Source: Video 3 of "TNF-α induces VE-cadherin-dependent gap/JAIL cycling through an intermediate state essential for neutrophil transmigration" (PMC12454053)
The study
The authors treat confluent human umbilical vein endothelial cells (HUVEC) with the inflammatory cytokine TNF-α and study cell shape, junctions, barrier function and the passage of neutrophils across the monolayer.

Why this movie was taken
It compares two monolayers, both given TNF-α (50 ng/ml; 6 h in the methods) and placed in a flow chamber at 1 dyn/cm². Left: control HUVEC. Right: HUVEC overexpressing the junction adhesion protein VE-cadherin tagged with EGFP (adenovirus). Human blood neutrophils (1 million) are injected into the stream; flow runs left to right (white arrow). Imaging is phase contrast (10x objective in the methods), so no fluorescence is shown. In the authors' scoring, phase-bright neutrophils are adherent on top and those that turn phase-dark have transmigrated. Yellow circles (left), red circles and a red arrow (right) are added marks whose meaning is not stated. Clock in mm:ss, 00:00 to 13:00; the printed 30 frames/sec is probably playback speed. Scale bars 100 µm.

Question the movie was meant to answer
How do neutrophils behave on each monolayer over time, and does VE-cadherin overexpression affect their adhesion or transmigration?

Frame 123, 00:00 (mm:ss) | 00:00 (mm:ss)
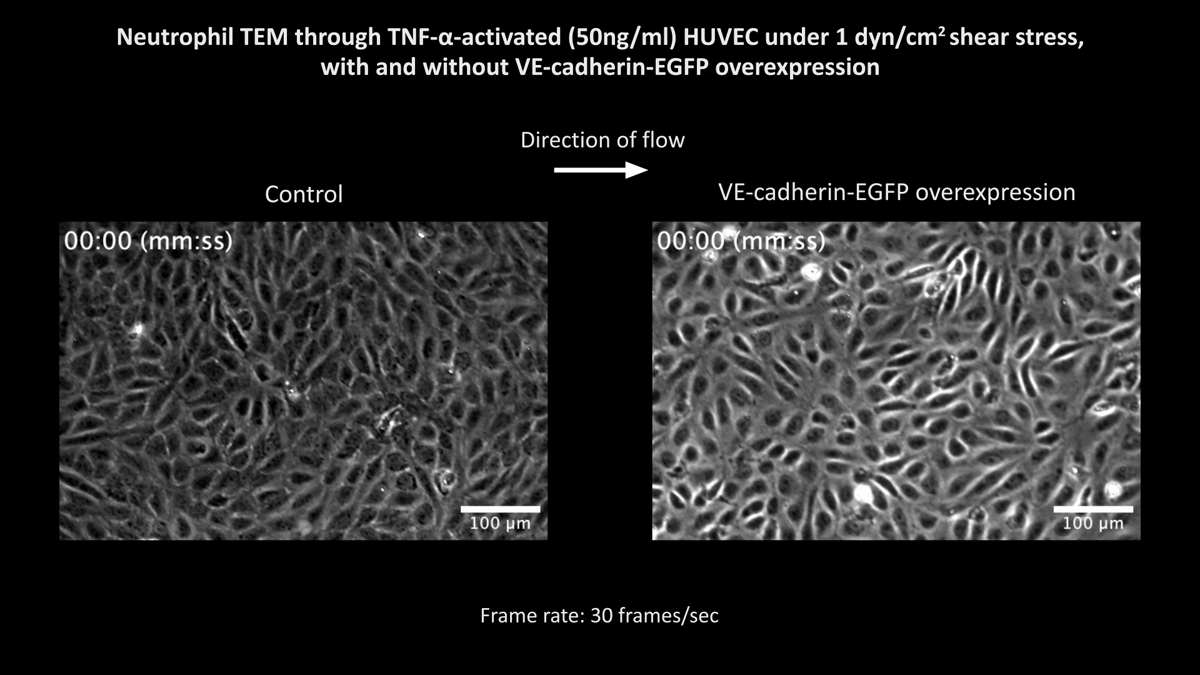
These two endothelial monolayers model the wall of an inflamed venule, with TNF-α having prepared them to capture neutrophils. In endothelium generally, TNF-α drives NF-κB-dependent expression of E-selectin, ICAM-1, VCAM-1 and chemokines. Selectins slow passing neutrophils, chemokines activate their β2 integrins, and the integrins grip ICAM-1 so the cells arrest, crawl and cross, mostly between endothelial cells. There VE-cadherin, anchored through catenins to actin, holds neighbours together and must yield locally for a neutrophil to pass. TNF-α also remodels these junctions and elongates the cells. The experiment asks whether extra VE-cadherin closes the route, and whether it affects capture, which depends on other molecules.

At time zero both monolayers are essentially confluent, without obvious large gaps. Many cells are elongated, in swirling groups rather than aligned with flow, which fits TNF-α activation and little shear conditioning, though without an untreated layer I cannot assign the shape to TNF-α. No clear population of small, phase-bright neutrophils has settled yet. The few large bright bodies, roughly 20 µm across in the VE-cadherin layer, are probably rounded or dying endothelial cells. The stronger halos there may reflect thicker cell bodies or just optics; phase contrast cannot report VE-cadherin levels.

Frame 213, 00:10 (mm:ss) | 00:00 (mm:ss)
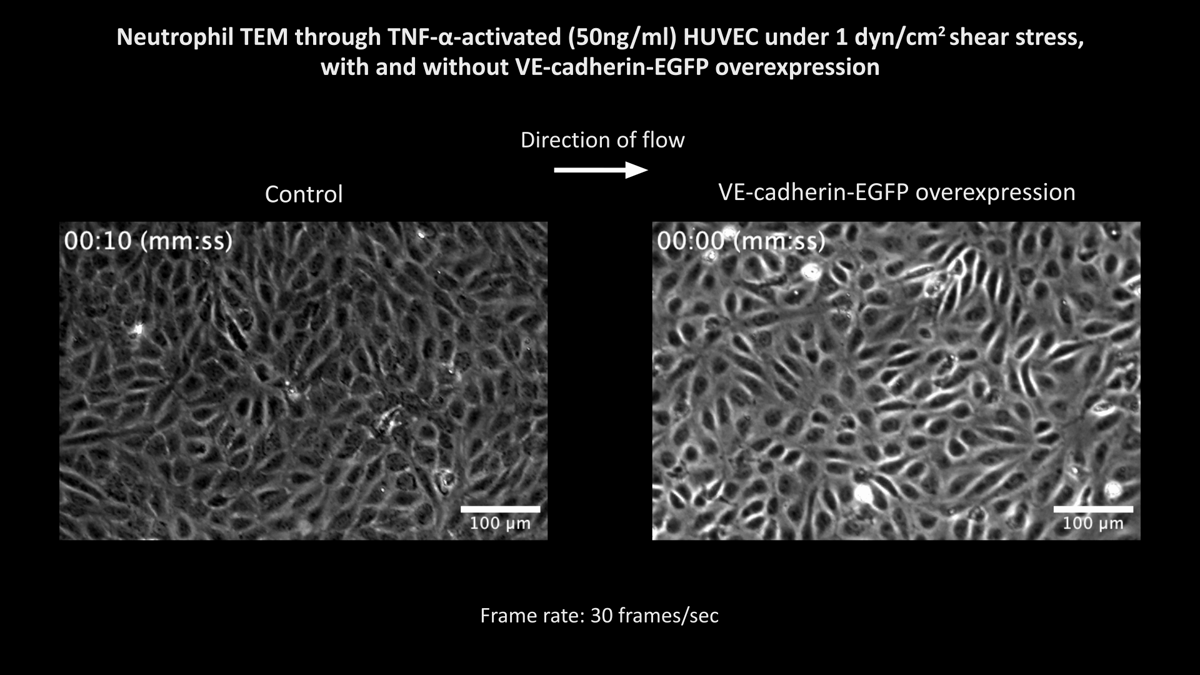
Neither monolayer has visibly captured a neutrophil yet. In the control, 10 s pass without an obvious new arrested cell, and the endothelial cells keep their outlines and contacts. That is expected, because endothelial shape and junctions usually remodel over minutes or longer. The bright bodies already present also hold their positions. A rolling neutrophil typically covers several µm per second and should have shifted by tens of µm, so these are probably attached debris or dying endothelial cells, and they should not be counted as captured neutrophils.

The neutrophils have probably not yet reached this stretch of the chamber. Cells carried freely in the stream could also cross the field between frames unseen, so this is no evidence of weak adhesion. The VE-cadherin layer's clock still reads 00:00, so its unchanged appearance says nothing about its behaviour, and the two layers should be compared by their own clocks.

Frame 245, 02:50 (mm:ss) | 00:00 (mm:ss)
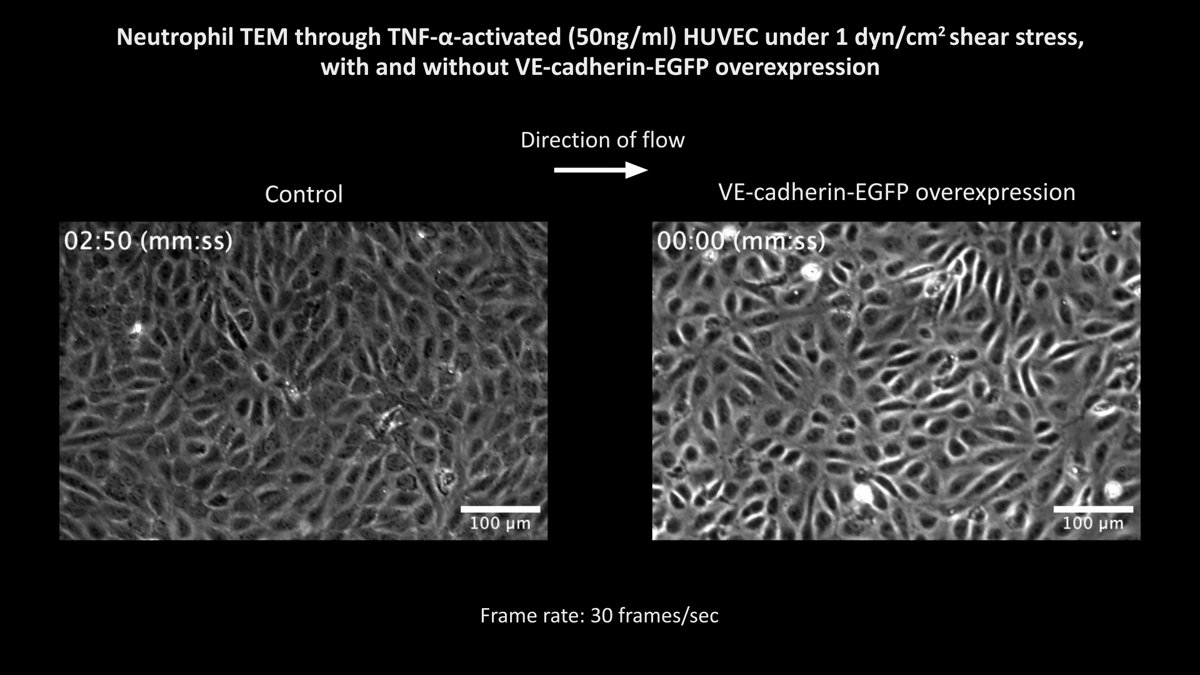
The control endothelium has spent nearly three minutes under flow as an intact sheet, still without a visible arrested neutrophil. Its cells keep their outlines and neighbours, and no obvious gap opens, so at this resolution the junctions withstand 1 dyn/cm² by themselves. That makes a useful baseline for any local opening once neutrophils arrive. The slightly softer cell edges at 02:50 are more likely a focus or illumination change than cell flattening or junction loosening.

TNF-α-activated HUVEC usually capture neutrophils within seconds of contact, because E-selectin is abundant about 4 to 6 h after the cytokine. The empty surface therefore probably means that the injected cells are still travelling through the tubing, not that the endothelium fails to hold them. The original bright bodies remain in place, strengthening the view that they are attached debris or dying cells.

The VE-cadherin layer's clock is still at 00:00, so no comparison is possible yet.

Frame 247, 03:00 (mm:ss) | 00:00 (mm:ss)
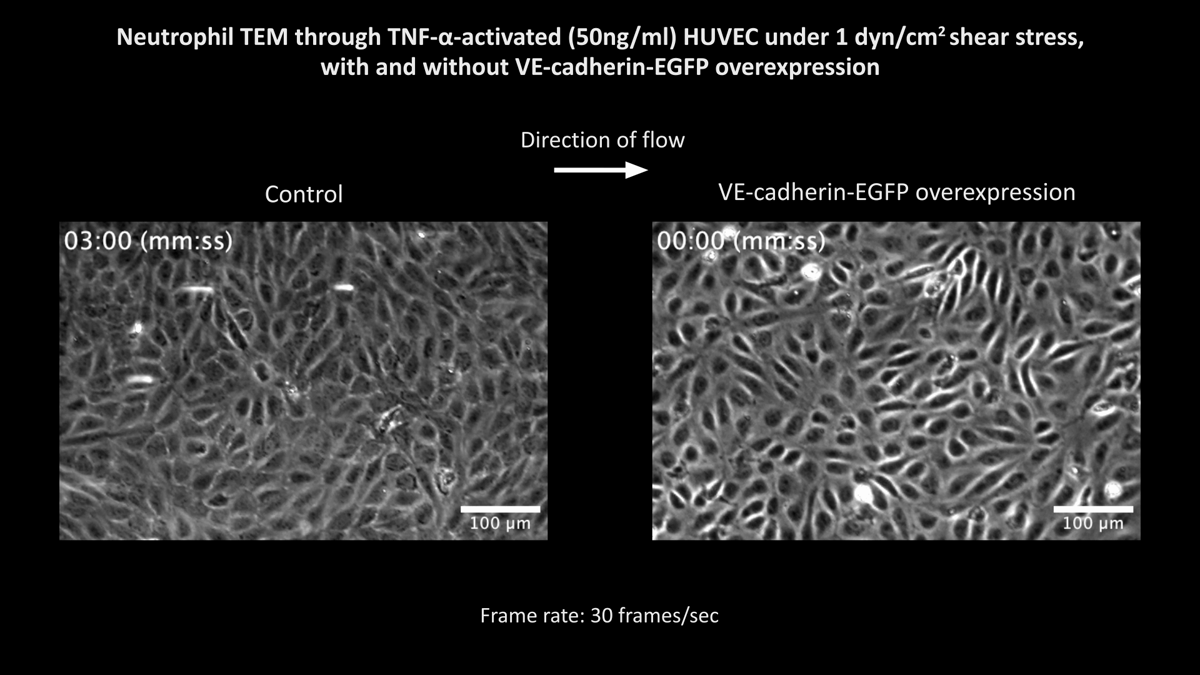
The first neutrophils have reached the control endothelium, but none is visibly held yet. At 03:00 three bright streaks lie parallel to the flow. They are most likely neutrophils smeared by their own motion during the exposure, because each is about 25 to 40 µm long and a neutrophil is only 8 to 10 µm across. Rolling on selectins, at a few µm per second, would hardly blur a cell in a short exposure. These cells are therefore probably still being carried near the wall, where 1 dyn/cm² should move them at hundreds of µm per second. Their unequal lengths may reflect different heights in the shear gradient, or brief braking contacts, which a single frame cannot separate.

Their arrival supports the earlier view that the surface was empty because of delivery delay, not weak adhesion. The endothelial sheet beneath is unchanged, so junctions have not visibly opened in advance. The VE-cadherin layer is still at 00:00.

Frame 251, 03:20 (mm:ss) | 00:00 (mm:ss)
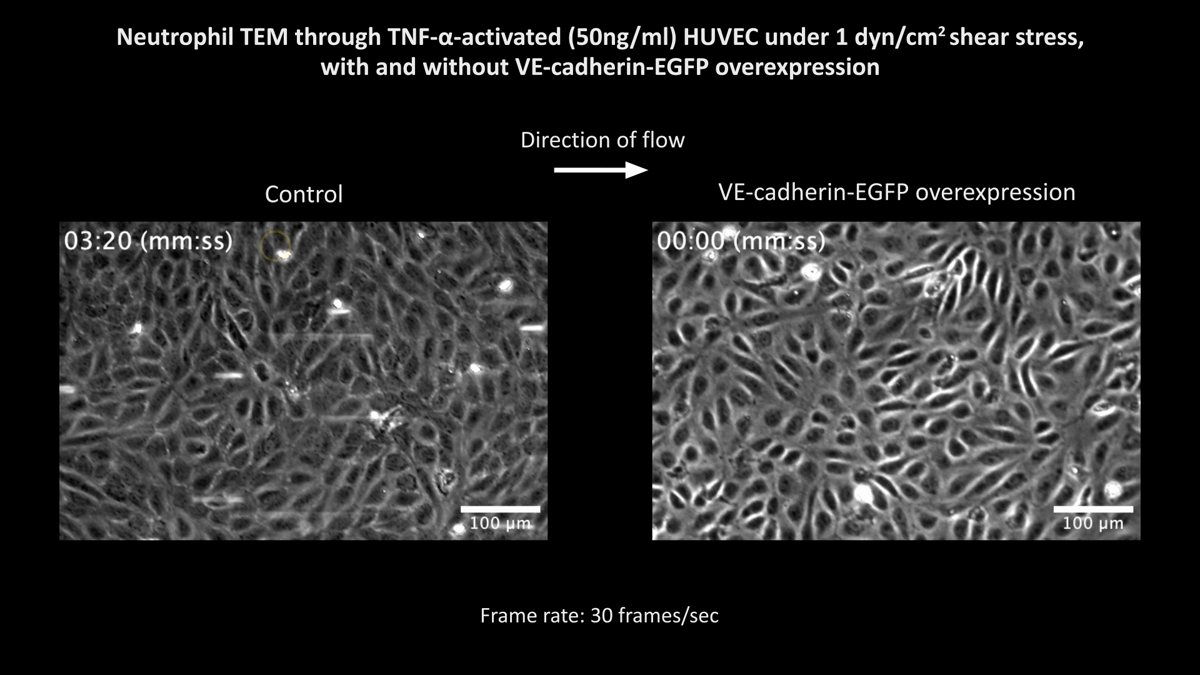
The control endothelium now moves from being passed by neutrophils to capturing them. Several compact, phase-bright cells sit on it at 03:20. Two toward the downstream side have held position for at least 10 s, and a third has slipped only about 10 µm downstream, roughly 1 µm/s, as in slow rolling or settling. At least two others have just appeared, so their arrest is unconfirmed. A compact bright body near the upstream side has lain there since time zero, before any neutrophil arrived, so it is probably attached debris or a dying cell and is not counted.

Capture within tens of seconds of arrival fits E-selectin slowing followed by β2-integrin arrest on ICAM-1, though the movie cannot identify the molecules. Other neutrophils still pass as streaks, some short and bright, others faint and about 100 µm long, probably faster cells higher in the shear gradient.

All captured cells remain phase-bright and no junction visibly opens, so this is adhesion without evident transmigration. The VE-cadherin layer's clock has not started.

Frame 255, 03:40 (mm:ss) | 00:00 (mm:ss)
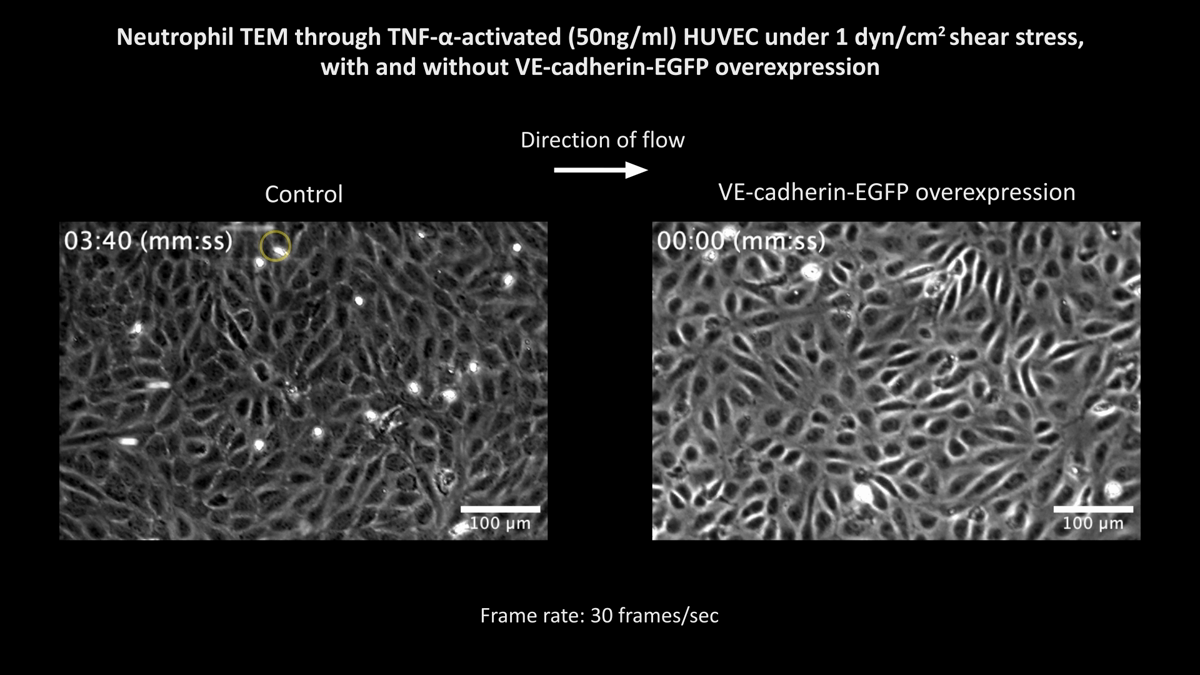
The control endothelium keeps capturing neutrophils, and some captured cells now pass from braking to firm arrest or crawling. Compact phase-bright cells rise from about six or seven to about twelve in 20 s, though the newest three have no later frame to confirm arrest. One cell unconfirmed at 03:20 probably moved about 30 µm downstream in 10 s (about 3 µm/s, a rolling speed), then stayed put for the next 10 s. That stop fits chemokine-triggered β2-integrin binding, although the molecules are not visible.

The circled cell and the one beside the debris have shifted about 6-8 µm, partly upstream. Flow cannot push cells that way, so this suggests early active crawling, usually Mac-1-dependent in neutrophils, but the steps are small. Crawling would let them search for a permissive junction.

All remain phase-bright over an intact sheet, so there is no evident transmigration. The VE-cadherin layer's clock is still at 00:00.

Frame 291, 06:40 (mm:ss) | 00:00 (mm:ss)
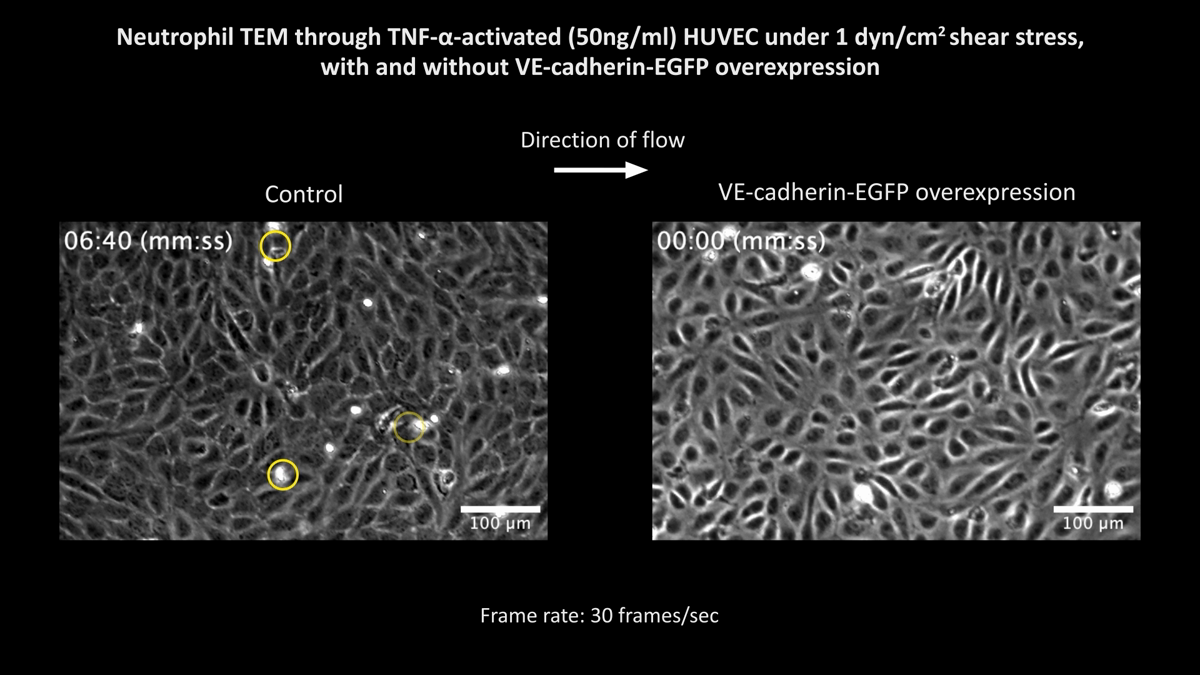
The control monolayer now probably lets its first neutrophil through, while others crawl and search. The first circled neutrophil is fully phase-bright at 04:10, partly dim by 04:40, and only a thin bright remnant by 05:40. A detached cell would vanish at once, so gradual dimming in place fits a cell flattening beneath the endothelium, within about 90 s. No lasting gap is visible, consistent with a small opening that reseals, although whether it lies at a junction cannot be resolved.

The lower circled neutrophil moves about 30 µm across the flow over two minutes (roughly 14 µm/min), then stops and appears to broaden, still bright. Cells near the downstream debris shift across the flow and partly upstream. Endothelial landmarks stay fixed, so this strengthens the case for active, integrin-dependent crawling. Bright cells number about ten, no longer rising, probably because fewer arrive.

The VE-cadherin layer remains at 00:00.

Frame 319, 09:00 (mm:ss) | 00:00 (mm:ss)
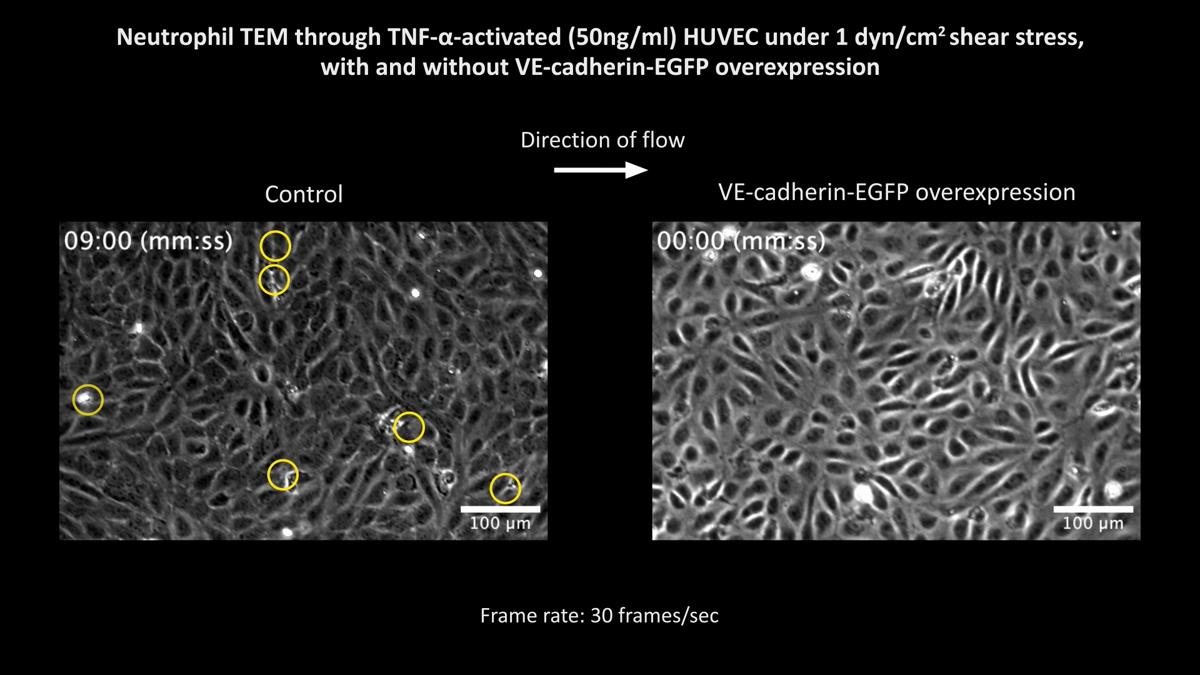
The control endothelium has moved from occasional to repeated neutrophil passage: four more circled cells probably cross in about two minutes. They share a sequence. Each slows, broadens from a compact bright body to roughly 20 µm, then darkens in place. The cell beside the debris first crawls another 12 µm upstream, which flow cannot cause, then darkens between 07:30 and 07:50. The lower circled cell darkens from about 07:00, the second upper cell between 08:00 and 08:20, and the far downstream one between 08:20 and 08:40. Irregular outlines remain and some shift, so these cells have probably flattened and begun moving beneath the endothelium, not washed away.

Broadening followed by darkening within tens of seconds suggests that finding and engaging an exit takes longer than squeezing through. Two exits lie only about 40 µm apart, perhaps a permissive patch, though two events cannot establish that. The sheet shows no lasting gap, supporting local, reversible junction opening.

Bright cells fall to about five, but not only through crossing. Two adherent neutrophils, still round and bright, let go and slide about 60-70 µm downstream in a single 10 s step before gripping again, so firm adhesion here is reversible. The upstream circled neutrophil is still bright. The VE-cadherin layer's clock remains at 00:00.

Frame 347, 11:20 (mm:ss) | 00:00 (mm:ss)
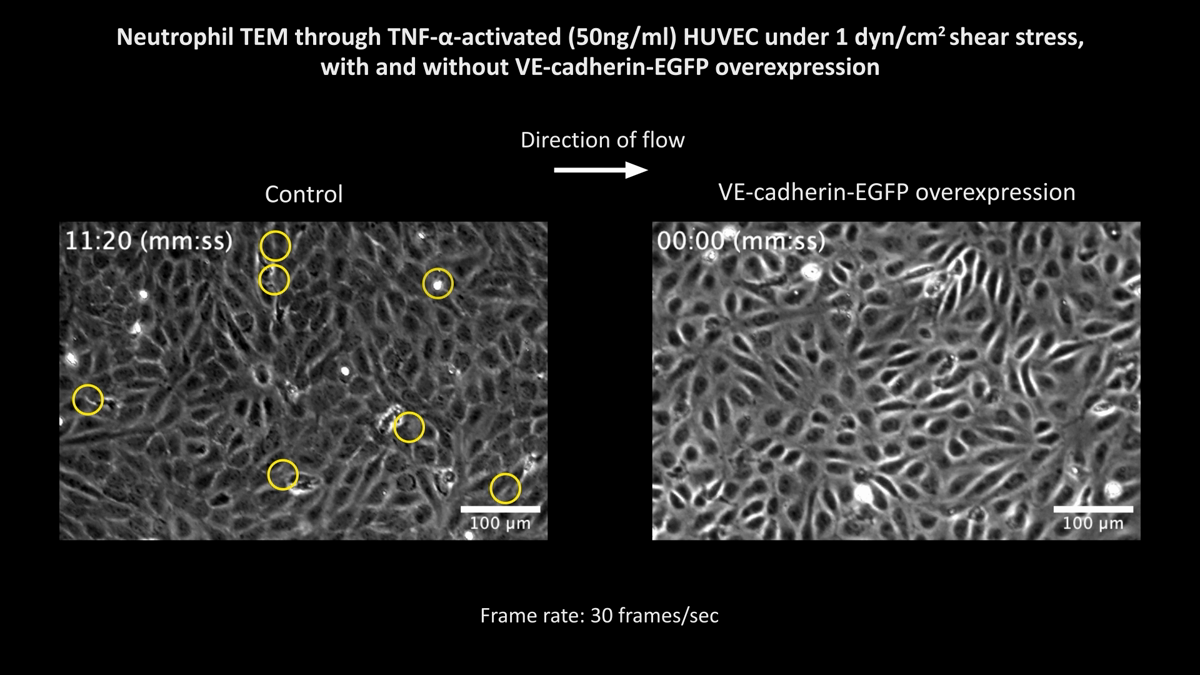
The control endothelium lets another neutrophil through, and cells that crossed earlier keep moving beneath it. The upstream circled neutrophil is bright at 09:30, mostly dim by 09:50, and has thin edges left by 10:10, so its crossing probably takes under a minute. The second upper cell's faint outline moves about 30 µm across the flow, the far downstream one moves about 30 µm within a minute, and the lower one lengthens and shifts about 20 µm downstream. Washed-off cells would leave no moving outlines, so crossing is better supported; these cells probably crawl between the endothelium and its substrate.

The newly circled neutrophil is still on top. It creeps about 28 µm, mostly downstream, in 140 s (about 12 µm/min), far slower than rolling, and stays compact and bright, so it is probably still searching. The bright cell below the debris does not find an exit. From 10:30 it slides about 35 µm downstream in 40 s while still fully bright, then is gone within 10 s with no dim outline left, so it probably lost its grip and was carried away.

A few new bright cells appear, some only briefly, so delivery and capture continue at a low level. The sheet shows no lasting gap. The VE-cadherin layer remains at 00:00.

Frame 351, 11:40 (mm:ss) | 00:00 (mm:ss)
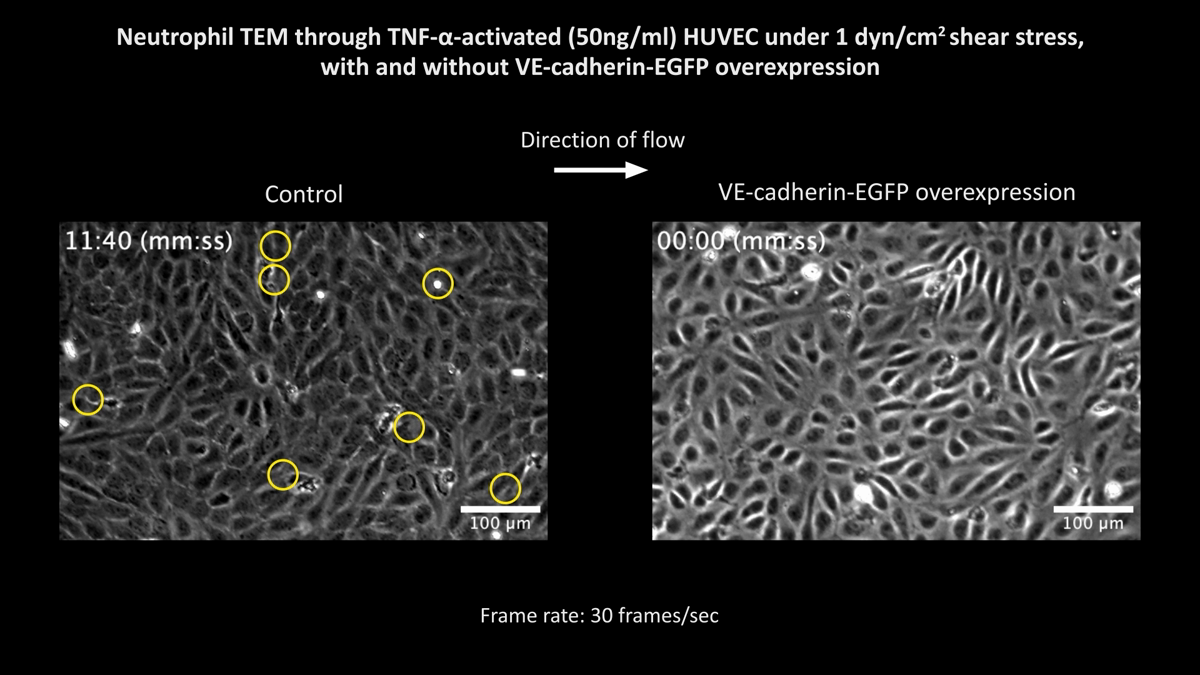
The control endothelium is still capturing neutrophils, and this interval mainly shows rolling, with no new crossing. One compact bright neutrophil upstream of the paired circles travels about 220 µm along the flow in 20 s, covering roughly 135 µm and then 90 µm in successive 10 s steps. Another in mid-field advances at a similar average, about 11 µm/s, until it lies far downstream. Identity between frames is inferred from matching flow lines, but this speed is far below that expected for free transport near the wall and suits brief selectin bonds forming and breaking. Neither cell has yet arrested. Brief bright cells noted earlier may have been rollers like these rather than failed captures.

The newly circled neutrophil instead stays put, compact and phase-bright, so firmly adherent but not across; its earlier creeping has paused. A third neutrophil, near the scale bar, barely moves and then slips about 30 µm downstream, suggesting its hold loosened.

The endothelial sheet stays intact. The VE-cadherin layer is still at 00:00.

